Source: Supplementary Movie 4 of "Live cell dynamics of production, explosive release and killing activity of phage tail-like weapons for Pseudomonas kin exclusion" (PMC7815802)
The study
The authors study R-tailocins, phage tail-like particles encoded in the genomes of plant-associated Pseudomonas bacteria, and ask what part they play in competition between closely related strains, using mutants, electron microscopy and time-lapse imaging of live cells.

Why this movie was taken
It films two strains mixed on an agarose patch. Pseudomonas protegens CHA0 carries sheath proteins tagged in tailocin #1 (mScarlet-I, magenta) and tailocin #2 (sfGFP, green); it was treated with mitomycin C for 30 min to induce tailocins, then washed. The competitor, P. protegens Pf-5, carries mTurquoise2 (blue) and was not treated. Panels, left to right: phase contrast merged with the colours, magenta, green, blue. Images were taken every 5 min at 22 °C; the printed clock runs from 90 to 445 min (probably time after induction). Many frames are repeats. Scale bar 5 µm. White arrows were added by the authors.

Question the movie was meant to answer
Where and when do the tagged tailocin signals appear, and what happens to the cells of each strain over time?

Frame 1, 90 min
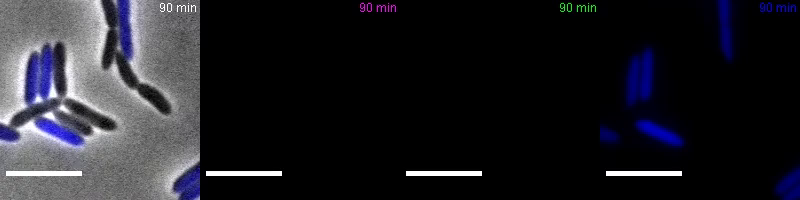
Two closely related Pseudomonas protegens strains share this patch, and one has been primed to build weapons that it can release only by dying. R-tailocins are headless, contractile phage tails: a sheath surrounds a rigid tube, and fibres recognise the target's surface, usually its lipopolysaccharide. In other pseudomonads, a bound particle contracts, drives its tube through the envelope and collapses the membrane potential. Producers have no secretion route for these particles, so phage-type holins and endolysins burst the cell from within. Mitomycin C damages DNA, and the resulting RecA-dependent response normally relieves repression of the tailocin genes. Here only CHA0 received it, so the experiment asks when each of its two tagged sheaths appears, whether one cell makes both, and what its lysis does to untreated Pf-5.

At 90 min, CHA0 has no detectable sheath of either type, as both tailocin channels are dark. Transcription may already be under way, since sheath protein must accumulate and its fluorophore mature before it shows. Both strains are intact, phase-dark rods: the unlabelled ones are presumably CHA0, and the mTurquoise2-filled ones are Pf-5, with retained cytoplasmic signal indicating sealed envelopes. Several cells of the two strains touch, so any released particles would have little distance to travel.

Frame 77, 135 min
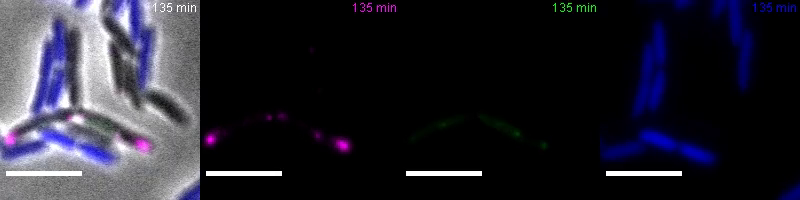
Two CHA0 cells lying end to end have begun making both tailocins, with sheath #1 becoming visible first. Its mScarlet-I signal appears as a speck near one pole at about 110 min, then as several foci along both cells by 120 min. By 135 min most of it sits in bright clusters at their outer poles. Assembled, rigid particles are probably excluded from the nucleoid and collect in the DNA-poor ends, although aggregation of tagged sheath could look similar. Sheath #2-sfGFP emerges around 120–125 min in the same two cells and stays faint, mostly diffuse with a few weak foci, suggesting a largely unassembled pool. Its lag could reflect later expression, or differences in fluorophore maturation and brightness.

Neighbouring CHA0 cells remain almost dark despite the same treatment, so induction varies between cells. No CHA0 cell has lysed. Pf-5 keeps elongating, and the cell below the producers divides, so it shows no sign of injury.

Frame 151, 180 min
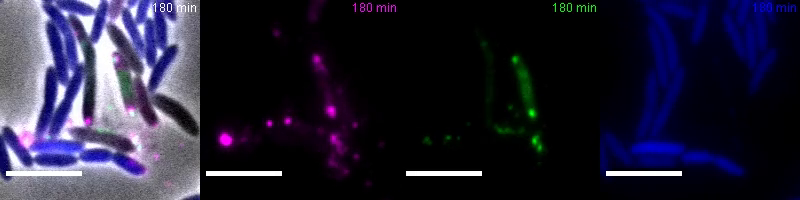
Both producer CHA0 cells burst between 160 and 165 min, releasing their sheath-tagged material beside Pf-5. Until 160 min sheath #2 kept accumulating and gathered into foci near the outer poles, as sheath #1 had, suggesting its diffuse pool was assembling. Both rods then vanish within one 5-min interval, too abruptly for gradual decay and consistent with phage-type holin–endolysin lysis. Their soluble fluorescence is lost, but foci of both sheaths persist on the patch and along neighbouring cells, as expected of polymerised sheath. These could be loose or bound particles, or clumped debris; the images cannot tell whether they have contracted.

The response is staggered, and sheath #1 again leads. A third CHA0 cell shows sheath #1 foci from about 135 min and sheath #2 shortly after, with both strong by 165–180 min. The long CHA0 cell above the lysis site gains a sheath #1 focus at its far pole by 160 min, before sheath #2 spreads faintly along it from 170 min. Another CHA0 cell, reaching in from the edge of the field, fills evenly with sheath #1 but shows no sheath #2, so the two tailocins are not always made together. The unlysed CHA0 rod beside the burst pair remains intact. Pf-5 cells still hold mTurquoise2 and their rod shape, so 15–20 min of exposure has caused no visible killing.

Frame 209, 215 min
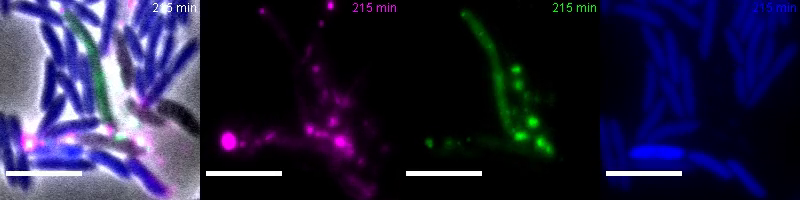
Two more CHA0 producers burst and a third CHA0 cell fails, renewing the supply of released material beside Pf-5. In the third producer, sheath #1 lies mainly toward the poles while sheath #2 fills the middle, becoming patchy by 195 min; by 200 min the body is gone and foci of both sheaths remain, as expected for holin-triggered wall breakdown. In the same interval the CHA0 cell at the field edge, with sheath #1 but no detectable sheath #2, also breaks up. A CHA0 rod next to the third producer pales and shrinks between 205 and 210 min and loses its polar sheath #1 focus, but a grey body stays.

The long CHA0 cell is now a late producer: diffuse sheath #2 rises along its length, while sheath #1, which appeared there first, spreads from the far pole into that half.

Released sheath #1 caps the poles of several Pf-5 cells. One streak travels with the growing pole of an upper Pf-5 cell, so it is probably attached. This fits other work in which Pf-5 O-antigens are the receptor for CHA0 tailocin #1, and Pf-5 resists tailocin #2 (PMC9213528). Every Pf-5 cell followed still holds mTurquoise2, and most keep growing. The brightest lengthens less than its neighbours, and its phase-dark body breaks up in the middle from about 195–205 min, possibly early injury or tilting.

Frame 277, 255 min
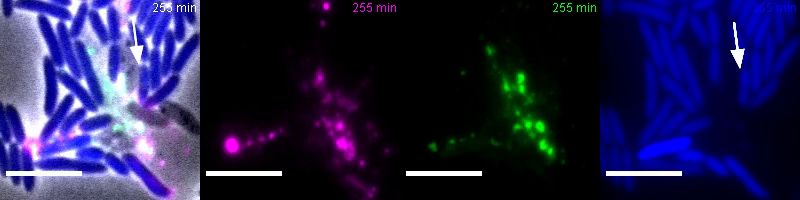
Three more CHA0 cells lose their integrity, and two are caught partway through lysis. The long sheath #2 producer first loses its polar sheath #1 signal between 215 and 235 min, is still a narrow rod at 235 min, shorter and wider at 240 min, and a pale ghost with scattered sheath #2 foci by 245 min. The rod beside the first burst pair, a weak producer of both sheaths, rounds into a grey, low-contrast body by 240 min, loses its diffuse fluorescence, and is collapsing by 255 min. Swelling and rounding suggest that endolysin has cut the peptidoglycan, so turgor is no longer held by a rigid wall; the pyocin endolysin of *P. aeruginosa* causes a similar rod-to-round change, usually followed by bursting within a minute (PMC4834629). An unlabelled, probably CHA0 rod above instead pales between 215 and 225 min but keeps its outline, leaking without bursting. It shows little sheath, so drug damage is an alternative to tailocin lysis.

Pf-5 grows and divides beside the debris until about 245 min, then nearly stops: one flanking rod lengthens from about 3.5 to 4.0 µm by 245 min and no further. The arrow marks a Pf-5 cell beside the pale ghost, with sheath #1 at its lower pole; it still retains mTurquoise2, so its death is not yet shown.

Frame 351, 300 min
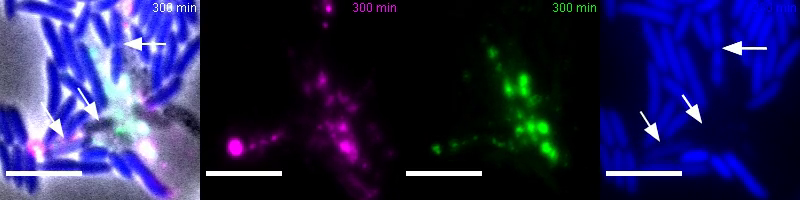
Pf-5 now begins to die, more than 100 min after the first CHA0 burst. The Pf-5 cell beside the pale ghost, with sheath #1 at its pole since about 205 min, loses its mTurquoise2 between 270 and 275 min. The brightest Pf-5 drops abruptly between 290 and 295 min, losing more than half of its signal but keeping a dim, even fill, so its leak stopped before it was empty. The short cell against the debris empties between 295 and 300 min. Their neighbours keep their signal, so bleaching is not the cause.

Both later victims keep a rod outline in phase contrast, unlike the CHA0 producers that rounded or vanished. They have probably leaked through a breached envelope while the wall held. That fits tailocin attack better than holin–endolysin lysis, although how a small tube lets out a whole protein is unclear; secondary membrane damage is likely.

The surviving Pf-5 cells barely lengthen throughout, so growth had largely stopped before the first leak. Foci of both sheaths line the brightest cell, and no new producer appears. The delay may reflect slow spread, or a dose topped up by later bursts. The sheath tags may also weaken the particles: in a companion film with untagged tailocin #1, a Pf-5 cluster beside bursting CHA0 empties about 25–80 min after the first burst. The upper Pf-5 cell newly marked still holds its signal.

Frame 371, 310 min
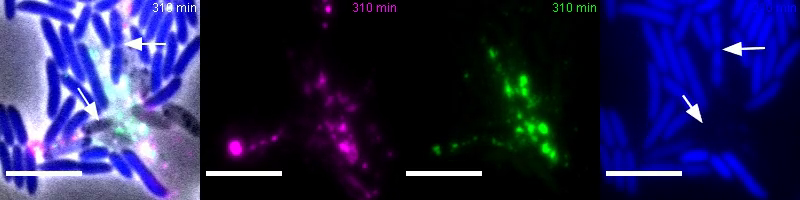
Killing of Pf-5 pauses in this interval: no further cell loses mTurquoise2, and the marked upper cell keeps its signal and rod shape. The two fully emptied cells stay dark, and the formerly brightest one keeps its dim residue without refilling or emptying further, so its leak has halted for now. All hold their outlines, so their walls have not broken down in these 10 min.

Foci of both sheaths still form a row along the partly emptied, formerly brightest Pf-5 cell. Pf-5 carries neither tag, so this sheath must come from CHA0, and its staying in place after most of the fluorescent protein leaked out suggests attachment to the envelope or trapping against it. The foci do not show which particles fired.

Pf-5 cells touching that cell remain filled. In other pseudomonads, one or a few R-type particles can kill a sensitive cell, so these survivors have probably escaped effective hits so far, or been hit without yet leaking. Many visible foci may be spent or aggregated sheath.

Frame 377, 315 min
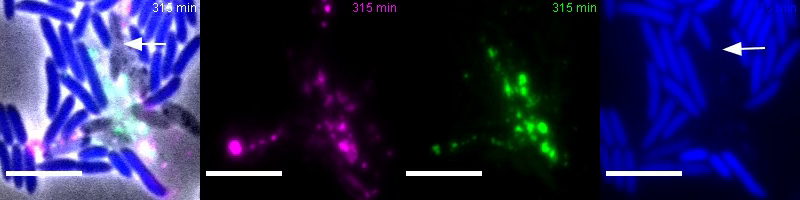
Killing of Pf-5 resumes at the marked upper site, where a Pf-5 pair, or one cell close to completing division, empties within a single 5-min interval. At 310 min mTurquoise2 filled both halves, with a narrow dim gap between them at the arrow; by 315 min both are dark except for a faint residue in the lower half. Adjacent Pf-5 cells keep their signal, so this is local loss of envelope integrity. The gap has been visible since about 245 min with little change. The halves may be one cell arrested with shared cytoplasm, letting one breach drain both, or two sisters hit within 5 min.

Both halves persist as pale grey rods, like the earlier victims, so the wall outlasts the leak. No CHA0 cell bursts and the sheath foci barely change, so the lethal particles were probably released earlier. Sheath #1 has marked the lower pole of this Pf-5 lineage since about 200 min, and a mixed focus of both sheaths has sat against it for over an hour. Other work finds Pf-5 sensitive to CHA0 tailocin #1 and resistant to tailocin #2 (PMC9213528), so #1 is the likelier killer, although proximity here cannot show it.

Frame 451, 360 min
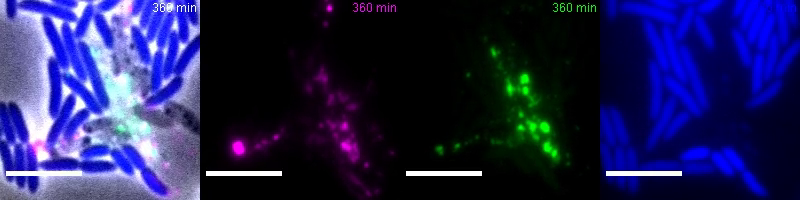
No further Pf-5 cell begins to leak in this interval, but one victim finishes emptying. The formerly brightest Pf-5 had kept a dim, even mTurquoise2 residue since its first abrupt loss 40 min before. It holds this level to 335 min, then loses it within 5 min, reaching the darkness of the other emptied cells. Two sudden steps suggest that the first breach closed or limited itself, and that a later hit, or failure of the damaged membrane, opened the envelope again. The residue fills the same rod beside the row of sheath foci, so a second dim cell is not needed, although one hidden beneath cannot be wholly excluded. What remains is a pale body with little outline.

One Pf-5 survivor still divides: the cell at the lower edge, marked by sheath #1 since the first bursts, narrows at its middle from about 330 min and is two cells by 355–360 min. Visible sheath on a cell is therefore not enough to stop division; it may be spent, aggregated or badly placed. Other survivors hardly lengthen.

No new CHA0 producer appears, and the sheath foci barely move. Most particles have apparently settled on debris or envelopes, leaving few free to diffuse. The earlier victims stay dark and look granular, probably from condensed residual contents.

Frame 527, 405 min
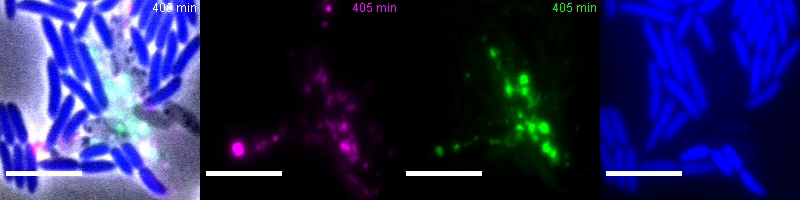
The system has nearly come to a standstill: no Pf-5 cell loses mTurquoise2 in these 45 min, no CHA0 cell bursts, and the foci of both sheaths stay where they were. With no new lysis to supply free particles, this fits an attack that has largely run its course, with the remaining sheath probably stuck to debris or dead envelopes, or already contracted. The slight fading of some sheath #1 foci may only be bleaching.

Pf-5 cells also show no clear elongation or division, even those away from the debris, continuing a slowdown that began around 245 min. An arrest that widespread points to a shared limit, such as depleted nutrients or oxygen or accumulated light damage, rather than to tailocin hits alone; in a companion film where CHA0 makes only tailocin #2, Pf-5 growth also slows strongly by these times without deaths. The survivors' mTurquoise2 still rises by about a tenth, which suggests continued protein synthesis or maturation, although a depolarised cell that has not leaked could look much the same.

The short victim against the debris loses its rod outline by about 380 min, leaving granular remains, so an emptied envelope does slowly come apart. The upper victims stay as pale, granular bodies.

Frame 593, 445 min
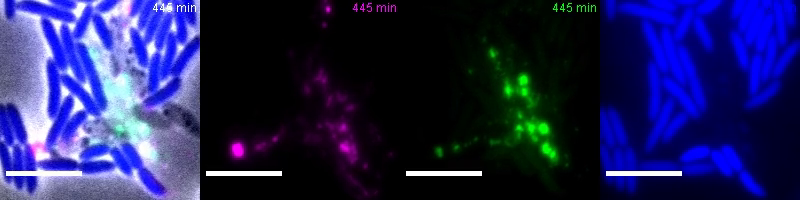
The mixed patch stays at a standstill to the end of the movie: no Pf-5 cell loses mTurquoise2, grows or divides visibly, no CHA0 cell bursts, and the foci of both sheaths keep their places. Pf-5 cells therefore began to leak only between about 270 and 315 min, with one emptying completely by 340 min, after the CHA0 lyses seen between about 160 and 255 min; the following 100 min added none. A one-time release of particles that are used up, or stuck to debris and envelopes, would produce such a limited wave. Because the survivors had already nearly stopped growing before the first leak, the images cannot separate exhausted particles from targets whose physiology has changed.

The dead Pf-5 cells remain as pale, granular bodies or remnants, some without a clear outline, so they came apart much more slowly than most CHA0 producers. The order and location of deaths support tailocin killing. With both sheaths mingled, this movie alone cannot say which tailocin killed or exclude other lysis products, but other work finds that purified CHA0 tailocin #1 kills Pf-5, whereas extracts with only tailocin #2, or with no particles, do not (PMC9213528).

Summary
R-tailocins are contractile, phage tail-like particles that their producer can release only by bursting. Here mitomycin-treated *P. protegens* CHA0 makes them beside untreated Pf-5. Both tagged sheaths are absent at 90 min. Sheath #1 appears from about 110 min in two adjoining CHA0 cells, and sheath #2 in the same cells at 120–125 min; later double producers follow the same order, and one cell makes only visible sheath #1. Diffuse signal gathers into foci, probably as sheath assembles. The first pair bursts between 160 and 165 min, two more producers by 200 min, and two more by about 245–255 min, after swelling or rounding as expected when endolysin weakens the wall. Foci of both sheaths remain, and sheath #1 caps several Pf-5 poles. Pf-5 grows until about 245 min, then nearly stops. Several cells abruptly lose mTurquoise2 from about 270 to 315 min, one of them in two steps ending by 340 min, while neighbours stay filled. Their bodies persist as grey rods that slowly turn granular, so the envelope leaked well before the body came apart. No deaths follow up to 445 min.

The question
The movie answers the question partly. It clearly shows that only some CHA0 cells make visible sheath, that single cells can make both, and that producers burst (110–255 min; at 215 min one late producer is still intact among released foci). It also clearly shows staggered Pf-5 leakage: by 300 min two marked cells are dark and a third, the brightest, is partly emptied; the marked upper site empties by 315 min; the brightest cell finishes emptying by 340 min; nothing changes from 360 to 445 min. Tailocin killing fits this order and location but is not proved by this movie alone, since both sheaths and other lysis products are mixed. Companion films supply the missing comparison: Pf-5 beside CHA0 making only tailocin #1 empties almost completely, whereas beside CHA0 making only tailocin #2 it keeps its signal. Other work agrees, naming Pf-5 O-antigens as the tailocin #1 receptor (PMC9213528). Retained mTurquoise2 still cannot reveal depolarised survivors.

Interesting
First, the two sheaths partly segregate inside one CHA0 cell, with #1 mainly toward the poles and #2 filling the middle before the third cell lyses. Assembly may occur at different times or sites. I am moderately sure of the pattern, but not of its cause, because tags can aggregate. Swapping fluorophores and cryo-electron tomography would test it.

Second, Pf-5 leaks more than 100 min after the first burst and only a few cells die, although sheath #1 sits on the poles of cells that survive, one of which divides. With untagged tailocin #1 in a companion film, a neighbouring cluster empties about 25–80 min after the first burst. The sheath tags may make many particles slow or inactive, or the dose may simply be lower here. The delay is clear; its cause is a guess. Purified tagged and untagged particles added at a known time, with a membrane-potential dye, would separate these.

Third, the brightest Pf-5 cell loses most of its mTurquoise2 at 290–295 min, holds a steady residue for 40 min, and empties at 335–340 min. Its bright mother grew and divided normally before any burst; this daughter lengthened until about 205–215 min, then stalled as its phase-dark body broke up. A first breach that reseals, followed by a second hit, would explain the steps. With one cell, confidence is low. Imaging many cells at shorter intervals, with wild-type and tailocin-deficient producers, would test it.

